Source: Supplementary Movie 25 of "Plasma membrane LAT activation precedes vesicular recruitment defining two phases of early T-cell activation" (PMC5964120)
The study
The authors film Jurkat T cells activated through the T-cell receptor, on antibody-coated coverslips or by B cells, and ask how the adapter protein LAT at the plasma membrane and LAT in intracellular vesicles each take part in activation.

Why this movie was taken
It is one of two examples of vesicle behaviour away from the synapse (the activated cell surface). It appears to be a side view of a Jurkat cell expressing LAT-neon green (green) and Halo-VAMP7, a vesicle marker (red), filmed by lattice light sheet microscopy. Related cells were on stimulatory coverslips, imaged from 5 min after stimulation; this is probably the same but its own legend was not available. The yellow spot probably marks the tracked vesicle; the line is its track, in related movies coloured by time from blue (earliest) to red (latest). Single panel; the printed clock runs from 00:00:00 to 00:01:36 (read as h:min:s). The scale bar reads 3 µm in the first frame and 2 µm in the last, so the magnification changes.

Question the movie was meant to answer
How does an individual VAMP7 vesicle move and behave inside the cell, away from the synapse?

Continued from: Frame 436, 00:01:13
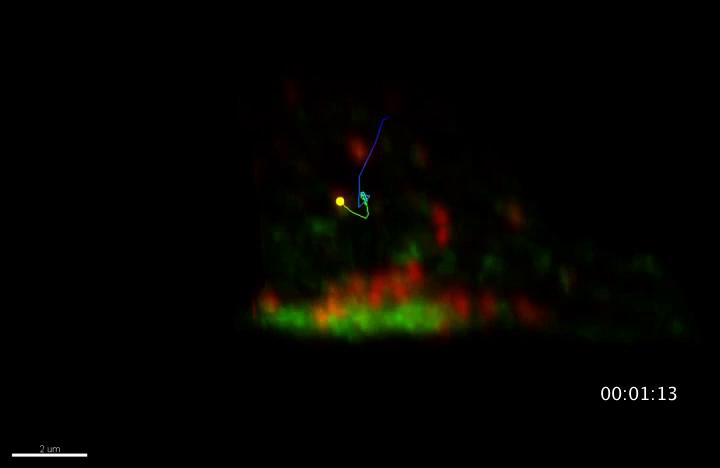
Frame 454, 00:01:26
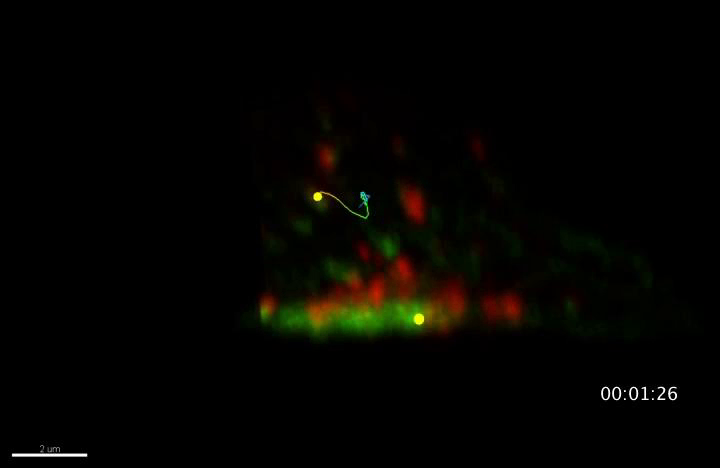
The marked VAMP7 vesicle is now mostly carried along rather than driven. It moves about 0.6 µm further sideways at roughly 0.05–0.09 µm/s, climbs to about 3.4 µm above the LAT-rich base, then dips slightly. VAMP7 bodies elsewhere in the upper cell shift 0.6–0.85 µm the same way, while the top of the synaptic pool moves only about 0.3 µm and the LAT layer holds. This gradient strengthens the shearing explanation, and the lost rise weakens the motor pull I suggested. The cell body itself is changing shape: the shoulder of the dome has nearly lost its LAT outline, while a LAT-outlined skirt spreads out low on that side. Flattening or leaning of the cell probably moves the cytoplasm.

Vertical movements still differ: the VAMP7 punctum above sinks about 0.2 µm, whereas the two-lobed body toward the slope rises about 0.5 µm and becomes one broader body. Merging or overlap would both explain that.

A LAT-rich spot above the synaptic pool first shifts about 0.6 µm with the drift, then nearly stops. A small VAMP7 punctum then leaves the pool and separates about 0.5 µm from it, which favours distinct vesicles there. A second tracking spot appears within synaptic LAT, over 4 µm from the first. It probably marks another vesicle; no arrival or fusion was seen.

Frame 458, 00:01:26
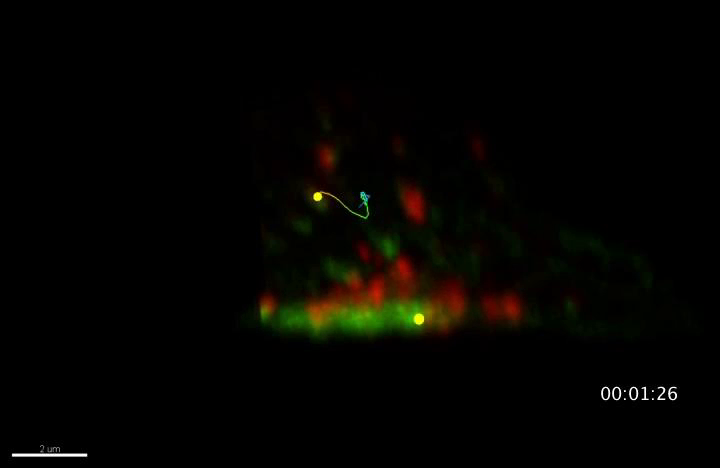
The cell does not change here: the clock holds at 1 min 26 s, and the marked VAMP7 vesicle, the other puncta and the LAT-rich synapse all keep their positions. This is one moment held still, so it is not evidence of a new pause or tether.

The held view does show the balance so far. The vesicle sits about 1.3 µm to the side of its cage but at nearly the same height, roughly 3.3 µm above the LAT layer. After its early directed run it has therefore made no lasting progress toward the synapse, which fits passive carriage with the sheared cytoplasm better than sustained motor delivery.

The second tracked spot lies in synaptic LAT where VAMP7 signal begins to overlap it. It could mark a vesicle close to the membrane, but the marker hides whatever lies beneath, so docking cannot be judged.

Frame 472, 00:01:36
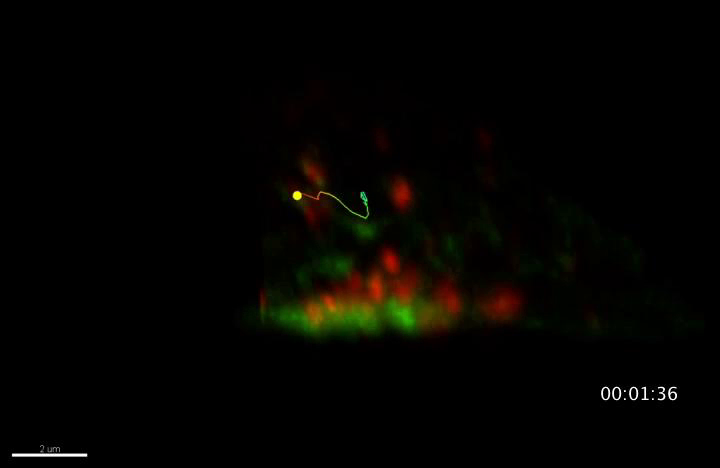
The marked VAMP7 vesicle moves unevenly, still without approaching the synapse. It barely dips in the first 3 s, then moves about 0.45 µm sideways at roughly 0.15 µm/s, then slows, ending about 3.2 µm above the LAT-rich base. The two-lobed body shifts only 0.25–0.3 µm during that faster step, and the punctum above sinks without moving sideways. Over the whole 10 s, however, these neighbours cover 0.3–0.4 µm against the vesicle's 0.55 µm, so most of its shift can still be shear, with at most a brief motor pull added. The LAT-outlined skirt on the sloping side stays out.

The clearest transport is the small VAMP7 punctum that left the synaptic pool. It travels about 1.7 µm up and sideways in 10 s, to within about 0.6 µm of the marked vesicle. That exceeds the drift several-fold and suggests a kinesin if the centrosome lies near the contact. The LAT-rich spot, which had paused, now moves about 0.8 µm the same way but falls behind, supporting separate vesicles.

The second tracked spot vanishes without a track, so it is weak evidence for a vesicle. A nearby synaptic LAT patch brightens, but delivery is not shown.

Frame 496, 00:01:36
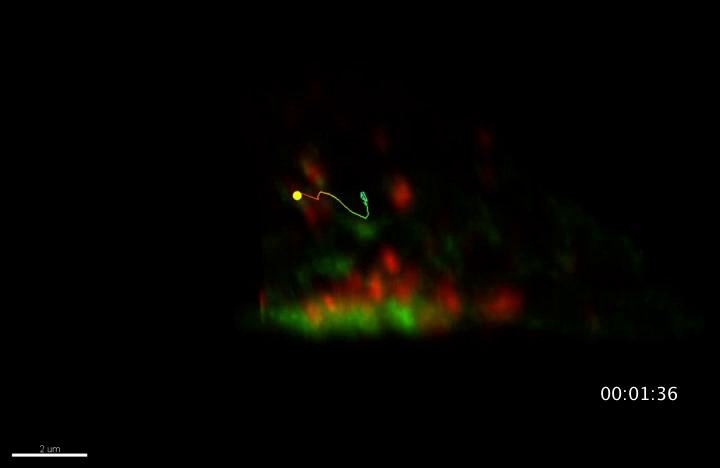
The cell does nothing further here: the clock holds at 1 min 36 s, and the marked VAMP7 vesicle, its neighbours and the LAT layer all keep their positions. This is the last time point held still, so it does not show a new pause, and the small VAMP7 punctum that was travelling outward cannot be said to have stopped.

The held view does show where the vesicle ended up. It lies about 1.8 µm to the side of its cage, probably a little more in depth, but at almost the same height, roughly 3.3 µm above the synaptic LAT. It therefore keeps the ground gained in its early run, but afterwards only lingers and moves parallel to the contact. One short motor-like run, long confinement against a drift that moved its neighbours, then release into that drift would explain this path. Over these 96 s the vesicle does not reach the synapse. One track cannot show whether it would later. LAT moved with it, above all during the run, so it probably carries LAT, although the marker covers the vesicle itself.

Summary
In this activated Jurkat cell, LAT holds a persistent layer at the synapse while VAMP7 vesicles above it keep rearranging. The cell body flattens or leans: its steep side slopes, LAT fades from the shoulder of the dome, and by 00:01:26 a LAT-outlined skirt has spread low on that side. The marked vesicle moves in stages. It jitters and creeps at up to about 0.05 µm/s, some 5.2 µm above the LAT layer, until 00:00:12. It then runs toward the synapse at 0.2–0.3 µm/s or more, probably pulled by a microtubule motor, and reverses by 00:00:25 after coming within about 3 µm. From then to about 00:00:51 it is confined to a knot roughly half a micron across, although a neighbouring vesicle drifts past, which favours a tether. It slips slowly toward the synapse until 00:01:04, then moves sideways with its neighbours, ending 1.8 µm from its cage and about 3.3 µm above the LAT layer at 00:01:36. Cytoplasmic shear probably carries it, with perhaps brief motor pulls. Microtubules and motors are not labelled.

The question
The movie answers this partly. It shows clearly how this one vesicle moves: a short directed run (00:00:12–00:00:22), long confinement (the knot at 00:00:41), then slow sideways movement (00:01:10–00:01:36). It approaches the synapse by about 2 µm but does not reach it or visibly fuse. Being away from the synapse therefore does not mean being immobile, and one run does not ensure delivery. The cause of each stage is inferred, steps of about 3 s and projection hide some motion, and one track cannot show what is typical. The opening at 00:00:00 only rotates the view. The vesicle probably carries LAT: a LAT spot stays against its synapse-facing side through the run, while another VAMP7 punctum above has no such companion. The marker hides the vesicle itself, so this is not proven.

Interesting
First, a VAMP7 punctum in the upper cell slides away from the sloping side from about 00:00:35, and other upper vesicles shift together from about 00:01:10. In the first minute the brightest synaptic LAT patch slides about 1 µm the opposite way. The cell body may shear over its contact as it flattens. I am fairly sure of these movements, less of their cause. Tracking nuclei and inert particles, with and without actomyosin inhibitors, would test it.

Second, a small VAMP7 punctum leaves the synaptic pool and travels about 1.7 µm outward in 10 s, by 00:01:36. It may be recycling or kinesin-driven traffic. I am fairly sure of the movement if it was matched correctly, unsure of its origin. Faster imaging with labelled microtubules, surface-labelled cargo and kinesin inhibition would help.

Third, a mixed LAT/VAMP7 structure below the marked vesicle lengthens by 00:00:25, its lower end reaching about 2 µm above the LAT layer, then shortens and becomes compact by 00:00:41. It could be a retracting, sorting tubule or regrouping vesicles, and the marked reversal may partly reflect which end was tracked. I have low confidence in either. Simultaneous two-colour super-resolution or correlative electron microscopy could decide.

